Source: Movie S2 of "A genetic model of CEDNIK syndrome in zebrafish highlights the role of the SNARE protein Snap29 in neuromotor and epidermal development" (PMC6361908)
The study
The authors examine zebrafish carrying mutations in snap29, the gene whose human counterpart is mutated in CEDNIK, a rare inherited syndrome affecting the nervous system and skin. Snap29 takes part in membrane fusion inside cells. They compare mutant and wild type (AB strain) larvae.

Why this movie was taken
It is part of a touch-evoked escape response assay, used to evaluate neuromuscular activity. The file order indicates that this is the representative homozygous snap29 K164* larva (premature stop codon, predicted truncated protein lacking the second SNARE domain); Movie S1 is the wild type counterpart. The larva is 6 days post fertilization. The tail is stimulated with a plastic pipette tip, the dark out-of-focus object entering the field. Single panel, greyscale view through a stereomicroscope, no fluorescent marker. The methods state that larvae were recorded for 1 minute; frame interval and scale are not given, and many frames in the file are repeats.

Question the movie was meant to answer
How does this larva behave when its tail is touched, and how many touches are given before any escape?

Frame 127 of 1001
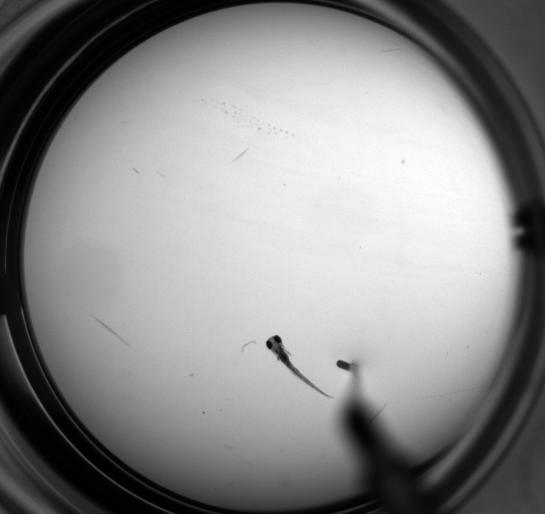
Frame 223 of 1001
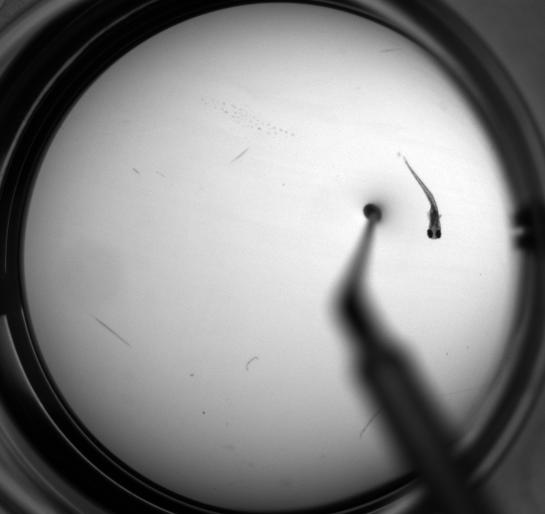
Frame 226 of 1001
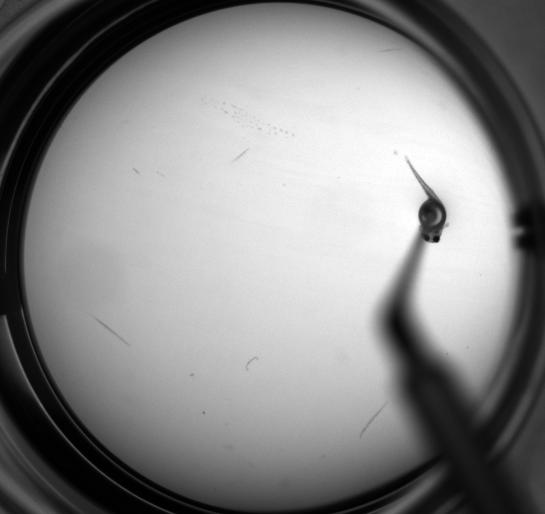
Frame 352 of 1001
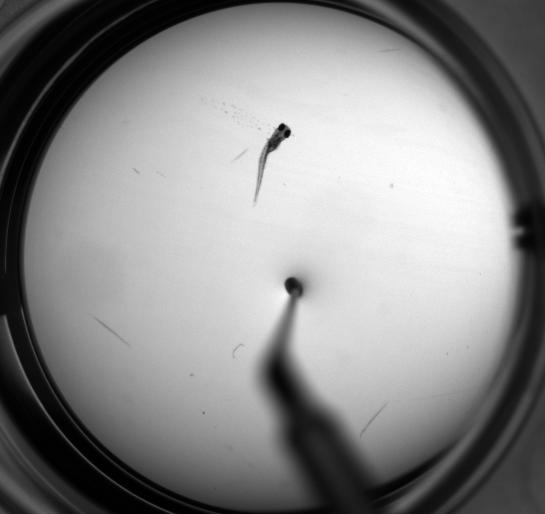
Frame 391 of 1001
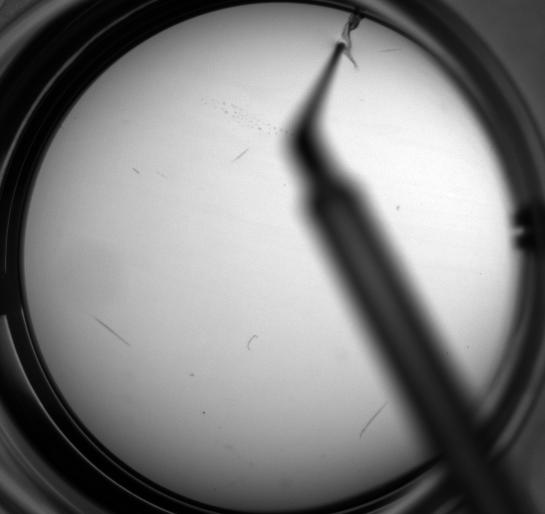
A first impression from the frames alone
Clear open-water turns go rightward for the whole movie, giving several net clockwise rotations. The heading steps through down, up-left, up, up-right, down (58, 86, 172, 200, 223), then left, up, right-up (314, 343, 372), and later right, down, left, up (718, 733, 742, 771). The closely sampled notes identify the clear turns of about 30 degrees or more as rightward. Touch normally evokes turns away from the stimulus, yet here turns are rightward even when the tip lies on the right. A persistent turning state, individual handedness, or left-right asymmetry in circuits, muscle or posture are all possible.

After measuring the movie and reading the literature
One bent mutant larva turned almost only right
One snap29 mutant zebrafish larva made 24 of 25 clear open-water turns to the right, with the probe on either side, and its trunk was bent to the right in all 18 resting periods measured, while one wild-type larva rested nearly straight and turned both ways.

What cannot be tested comes first: there is one mutant and one wild type, the cause of the turning cannot be probed, and the first bend after touch is usually too fast for the frames. Claims below concern this larva's net turns and posture.

A touched zebrafish larva normally bends away from the touched side. The first reader saw that the larva in Movie S2 seemed to turn only right. By eye, with tracked headings in support, I count 24 right and 1 left among 25 clear open-water turns. The last right turn is blurred and cut off. Automatic tracking, which catches fewer turns, gave 9 of 9 right. The one left turn, and a left swing over frames 1-63, occur while the tip pushes the tail. Left bends do begin at 485 and 509. Along the wall the larva goes both ways. Over two stretches the heading adds up to about 4.6 clockwise rotations, with gaps bridged. The tip lay on the right in about nine turns, on the left in about seven, and unclear in eight.

Posture has the same sign. In 18 of 18 open-water rest episodes the trunk is bent right, median 18 degrees, just behind the head and yolk region. The bend is present in frame 1. It is not constant: about 12-19 degrees early and 17-29 later, easing in some rests and growing in others. That speaks against a rigid spine alone. The wild type of Movie S1 was nearly straight, though only three strict rest episodes were measured, and turned both ways by hand count (about 9 left, 6 right). Its short automatic list leaned right, 5 to 2.

A standing one-sided bend, or the drive that holds it, probably biases the turns; this is inference. One candidate is the righting reflex: larvae with a deflated bladder stay tilted and keep bending, and these mutants lack an inflated bladder. Roll could not be measured. Muscle imbalance and a one-sided ear or neural defect stay open. Ordinary handedness fits less well.

The parts of the paper I read, Figs 2 and 4, and the supplement text report touch counts, poor swimming and no bladder inflation, not turn side or bend. Bent, circling larvae with bladder defects are known from manganese treatment. What is left is one snap29 mutant whose resting bend and net turns share a side: a new case of a known kind, and a reminder that its touch responses may partly reflect posture.

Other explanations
1. Sustained vestibular bend reflex, about 0.35. For: roll-tilted larvae bend near the swim bladder toward the ear-up side and bladder-deflated larvae stay tilted and keep bending (PMC10006170); K164* mutants lack an inflated bladder. Against or missing: roll is unmeasured; mutant eyes look about equal (right-left area index median +0.012, right larger in 12 of 18), and that index failed on WT, so it cannot decide.

2. Structural curvature or muscle imbalance, about 0.25. For: never zero in 84 rest frames; mutant muscle is abnormal (Fig 4A). Against: bend size changes during the movie; the published 5 dpf dorsal K164* larva looks straight.

3. One-sided ear, brain or tonic motor drive, about 0.25. For: growing and easing bend; curved, circling larvae are known. No direct evidence here.

4. Ordinary individual turn preference, about 0.07. Against: in light, escape direction showed little or no link with circling preference (PMC7054361); it does not explain a resting bend. That study used sound, not touch.

5. Bend left over from each right turn, about 0.08 as sole cause. For: the bend is larger later and eases in some rests. Against: present in frame 1; not gone after any measured rest; grows in some rests.

6. Tip side sets direction. Not supported: about 9 right and 7 left among 24 right turns, 8 unclear; true contact and the first bend are unresolved.

7. Tip pushing the body. Explains left rotation at 1-63 and 93-95, not the curved-body turns that carry the larva away.

8. Optics or display. Not supported: same sign at all heading quadrants and field halves. Mirroring would only rename the side.

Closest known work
Nearest, PMC4213728 (opened, passages): manganese-treated larvae with underdeveloped swim bladder, curved spine, circling and long one-sided tail bends. Same: bend, circling, bladder defect. Differs: toxin, sideways floating, clockwise and anticlockwise circling.

PMC10006170 (opened, passages): roll tilt causes a bend near the swim bladder that persists when the bladder is deflated. Same: bend site and bladder state. Differs: imposed tilt; no turn bias in the passages read.

PMC7054361 (opened, passages): lasting individual left/right preference in the dark; little or no link to acoustic escape direction in light.

PMC4904276 (opened, passages): needle touch gave turning away from the touched side in 8 of 8 larvae. Differs: here net turns go right with the tip on either side.

PMC8685292, PMC6789041: search abstracts only. A snap29 zebrafish search returned no other snap29 fish paper.

Left as new: one snap29 mutant with a standing trunk bend and net turns of the same sign.

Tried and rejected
First tracker (displayed) took dish-edge shadows for larvae and one eye for the head tip; its numbers (mutant median -13.5, right 72%, left 11%) are superseded by a check. Eye-area roll index failed on WT (only 6 of 14 scored, SD 0.42) and decides nothing (a check crashed). Tip side as predictor: not supported. Net left turns in open water: one found (93-95). The binomial (p = 1.5e-6) and Fisher (24:1 versus 6:9, p = 1.5e-4) tests of a check and the Wilcoxon p = 8e-6 of a check treat repeated events of one fish as independent, so they say nothing about genotype.

